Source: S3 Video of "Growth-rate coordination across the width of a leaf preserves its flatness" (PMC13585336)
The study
The authors image the same living first leaves of Arabidopsis thaliana once a day by confocal microscopy, in wild type and in the jaw-D mutant, whose leaves are wavy. They segment the epidermal cells, track their descendants and ask how cell growth and division relate to leaf shape.

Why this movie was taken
It shows the lineage tracking in one wild-type leaf, from 4 to 8 days after sowing (DAS). The view is the abaxial (lower) epidermis, drawn as a curved surface mesh. Grey signal is a fluorescent plasma membrane marker outlining cells. Each colour patch is one clone: a cell at 4 DAS and all its descendants. Colours are arbitrary labels; grey cells could not be traced through all time points. The petiole (stalk) is at the base, the proximal end; the tip is distal. Growth is animated from daily images, so some frames may be interpolated. No clock is printed, and the first usable frame may be later than 4 DAS. Black bar 200 µm.

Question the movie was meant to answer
How do the size, shape and position of individual clones change as the leaf grows, and does this depend on where in the leaf they lie?

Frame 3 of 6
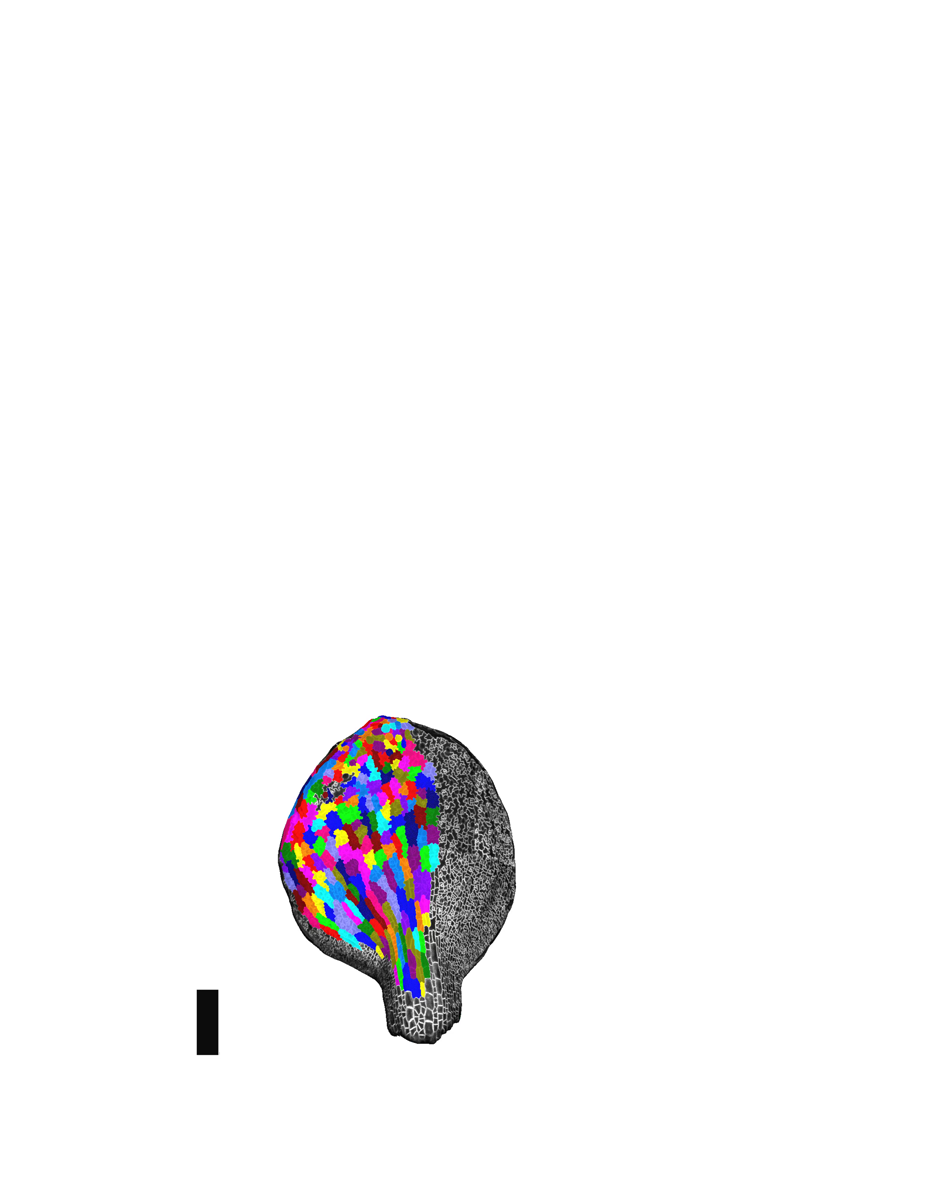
The abaxial epidermis of a young first leaf is a single sheet of cells glued together through shared walls. Cells cannot slide past one another, so the leaf takes shape only through where, how fast and in which direction turgor-driven wall expansion occurs, while division partitions the enlarging area. Each marked clone, one 4-DAS cell plus its descendants, therefore works as a strain gauge: its area records accumulated growth and its elongation mostly records growth direction. In Arabidopsis leaves generally, division and growth slow first at the tip and persist longer near the base; the tracking will test how clone fate depends on position.

The leaf is about 1 mm long, with a broad blade already distinct from a short petiole. Many patches are larger than single cells in the untraced half, so the clones have probably already divided and this is later than 4 DAS. Growth has already differed by region: distal clones are small and compact with lobed borders, as expected where pavement cells have begun differentiating, whereas clones along the midrib and toward the petiole are drawn into narrow strips along the long axis. In the proximal blade, clones slant outward from the base, suggesting growth that fans into the widening lamina.

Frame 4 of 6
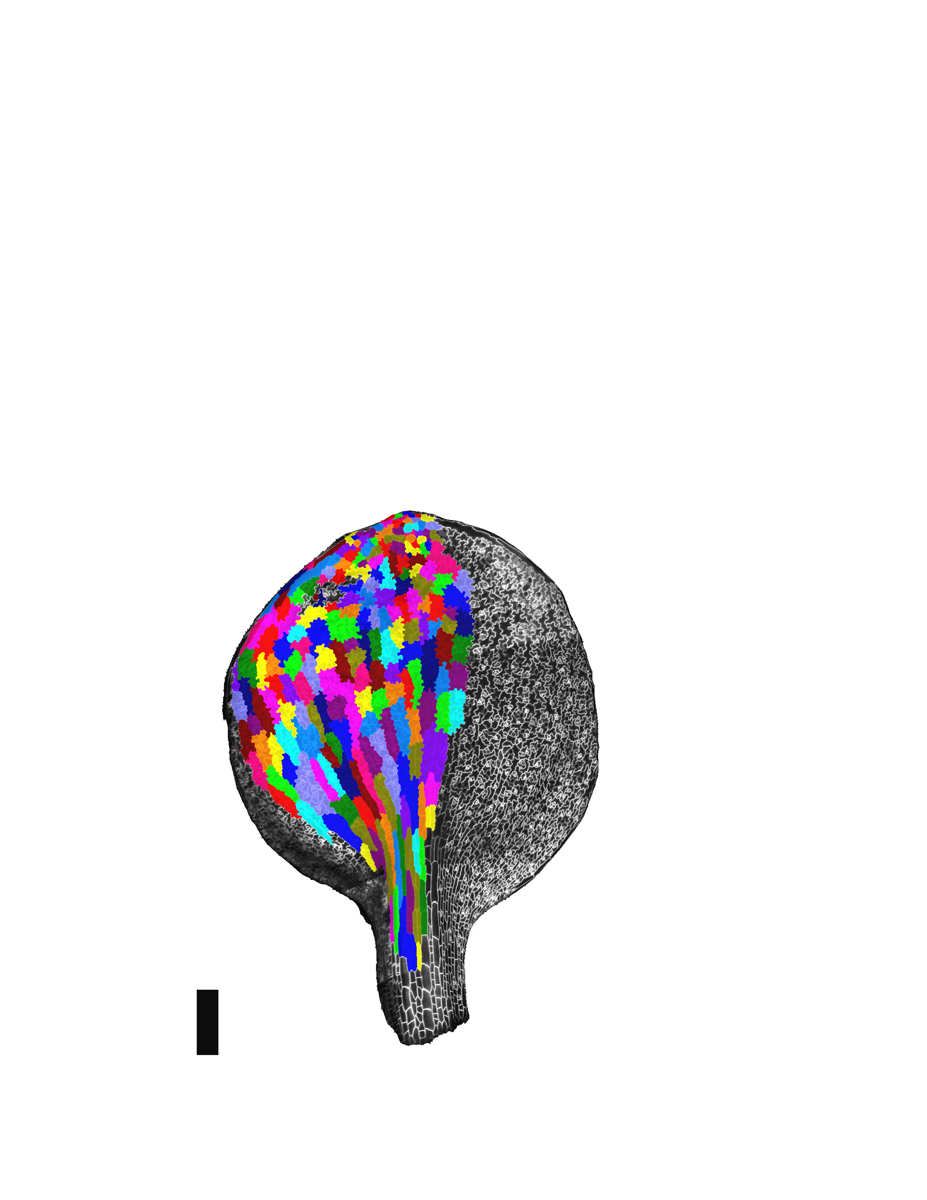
Growth is now graded along the leaf, fastest at the blade base and slowest but not finished at the tip. The leaf lengthens from about 1.0 to 1.6 mm. Clones nearest the tip still gain about half in visible area, mid-blade clones slightly more than double, and proximal blade clones nearly triple. Curvature foreshortens tip clones lengthwise, but they also widen least, by about a quarter, so the tip really lags. Clones keep their neighbours, as expected for walled cells that cannot slide.

Growth direction differs too. Midrib and petiole clones double in length but gain only about 10% in width, probably because aligned cellulose restrains their girth, whereas the blade widens and lengthens almost equally. Proximal blade clones, already about three times longer than wide, grow about 1.7-fold both along and across their slant, so the fan is enlarged rather than drawn out further.

Differentiation seems to be following the slowdown baseward: in the untraced half, jigsaw-shaped pavement cells are now plain distally and extend into mid-blade, among small cells that are probably stomatal lineage. Cells at the blade base remain small and narrow, consistent with continued division there, though individual divisions cannot be followed.

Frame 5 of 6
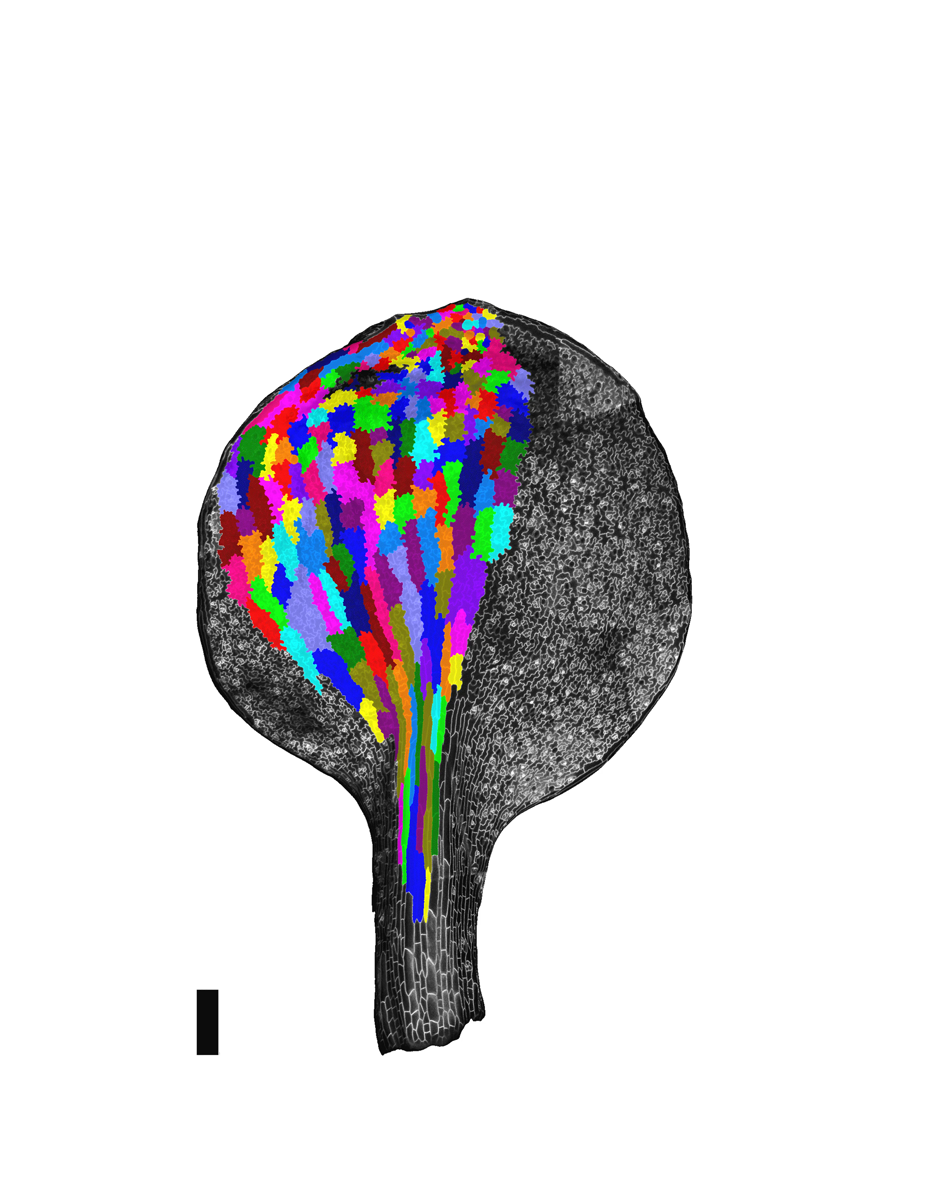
The blade base is now leaving the dividing, narrow-celled state and joining the expanding, differentiating lamina. Jigsaw-shaped pavement cells with scattered small, bright cells, probably stomata and their precursors, reach nearly to the petiole in the untraced half, and proximal clones have gained lobed borders. Midrib and petiole cells stay smooth and elongated, so their identity probably sets a different wall behaviour.

The leaf lengthens from about 1.6 to 2.3 mm, a smaller proportional gain than before, suggesting slowing if the intervals are equal. Growth is slowing in every region but remains base-weighted: clones at the blade base gain 80–100% in area and mid-blade clones about 60%, in both length and width, while those nearest the tip gain only about 15%. Tip clones widen by only about a tenth, so forward curvature alone cannot explain this near-halt. Midrib clones lengthen about 1.7-fold and hardly widen.

Proximal blade clones again grow in both directions, now slightly more in width than in length, so the base broadens partly through lateral growth. The enlarging proximal margin is largely untraced, and some of it may simply have turned into view, so its contribution is uncertain.

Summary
The abaxial epidermis shapes the leaf through local differences in wall expansion, because walled cells cannot slide and division only partitions the area that growth provides. No clock is printed, but the file holds five distinct images, the first and last matching in size the 4- and 8-DAS meshes of the companion video, so frames 3–5 are probably 6, 7 and 8 DAS. Across them the leaf lengthens from about 1.0 to 1.6 to 2.3 mm and widens from about 0.7 to 1.15 to 1.5 mm.

In frame 3 distal clones are compact and lobed, while proximal and midrib clones are already narrow. By frame 4 growth is graded: tip clones gain about half in visible area while proximal blade clones nearly triple, and jigsaw-shaped pavement cells extend into mid-blade. By frame 5 these cells nearly reach the petiole, the tip has almost stopped growing, and the blade base still expands in both directions. This tip-to-base order fits the division-to-differentiation front known to move from apex to base in Arabidopsis leaves [PMC12325319].

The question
Clone fate depends strongly on position. From frame 3 to 5, visible clone area rises about 1.6-fold at the tip, 3.5-fold in mid-blade and 5-fold in the proximal blade. Distal clones stay compact. Mid-blade clones enlarge in length and width, remaining blocky. Proximal blade clones are about three times longer than wide by frame 3, then grow almost equally in both directions. Midrib and petiole clones become strips: they lengthen about 3.5-fold and widen only slightly, and the most basal ones nearly quadruple in length. Clones keep their order and neighbours, but unequal growth moves distal ones farther from the base.

Followed back to 4 DAS in the companion video, typical clones expand about 10-fold at the tip, 85-fold in mid-blade, 120-fold in the proximal blade and 45-fold in midrib and petiole, where most of the gain is length. The movie therefore answers clearly for size, shape and position; cell numbers per clone, the proximal margin and exact areas on the curved tip cannot be read here.

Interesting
1. Proximal midrib clones become smooth strips, but clones on the same midline farther distally are blocky and lobed. Midrib-type growth may fade toward the tip, or distal cells may have left it early. The pattern is clear, the cause unknown. Live imaging of microtubules and a midrib-identity reporter, alongside growth direction, could separate these.

2. Neighbouring clones often differ severalfold in area, and much of this is inherited: outside the tip, a clone that starts larger than its neighbours at 4 DAS usually ends larger, although smaller cells tend to expand relatively more. At the tip, several clones end as smooth discs about 20–25 µm across, probably stomata, which suggests some cells there were near that fate by 4 DAS. Lineage could explain the remaining differences; comparing stomatal and non-stomatal clones, including in *speechless* mutants, which form no stomata [PMC7046557], would test it.

3. The untraced proximal margin grows about eightfold in visible area between frames 3 and 5, from about 5% to 9% of the blade. A few basal marginal cells may build a disproportionate share of the lower blade, though tissue may also have turned into view. Confidence is low to moderate. Tilted imaging or induced sectors at the basal margin would test it.

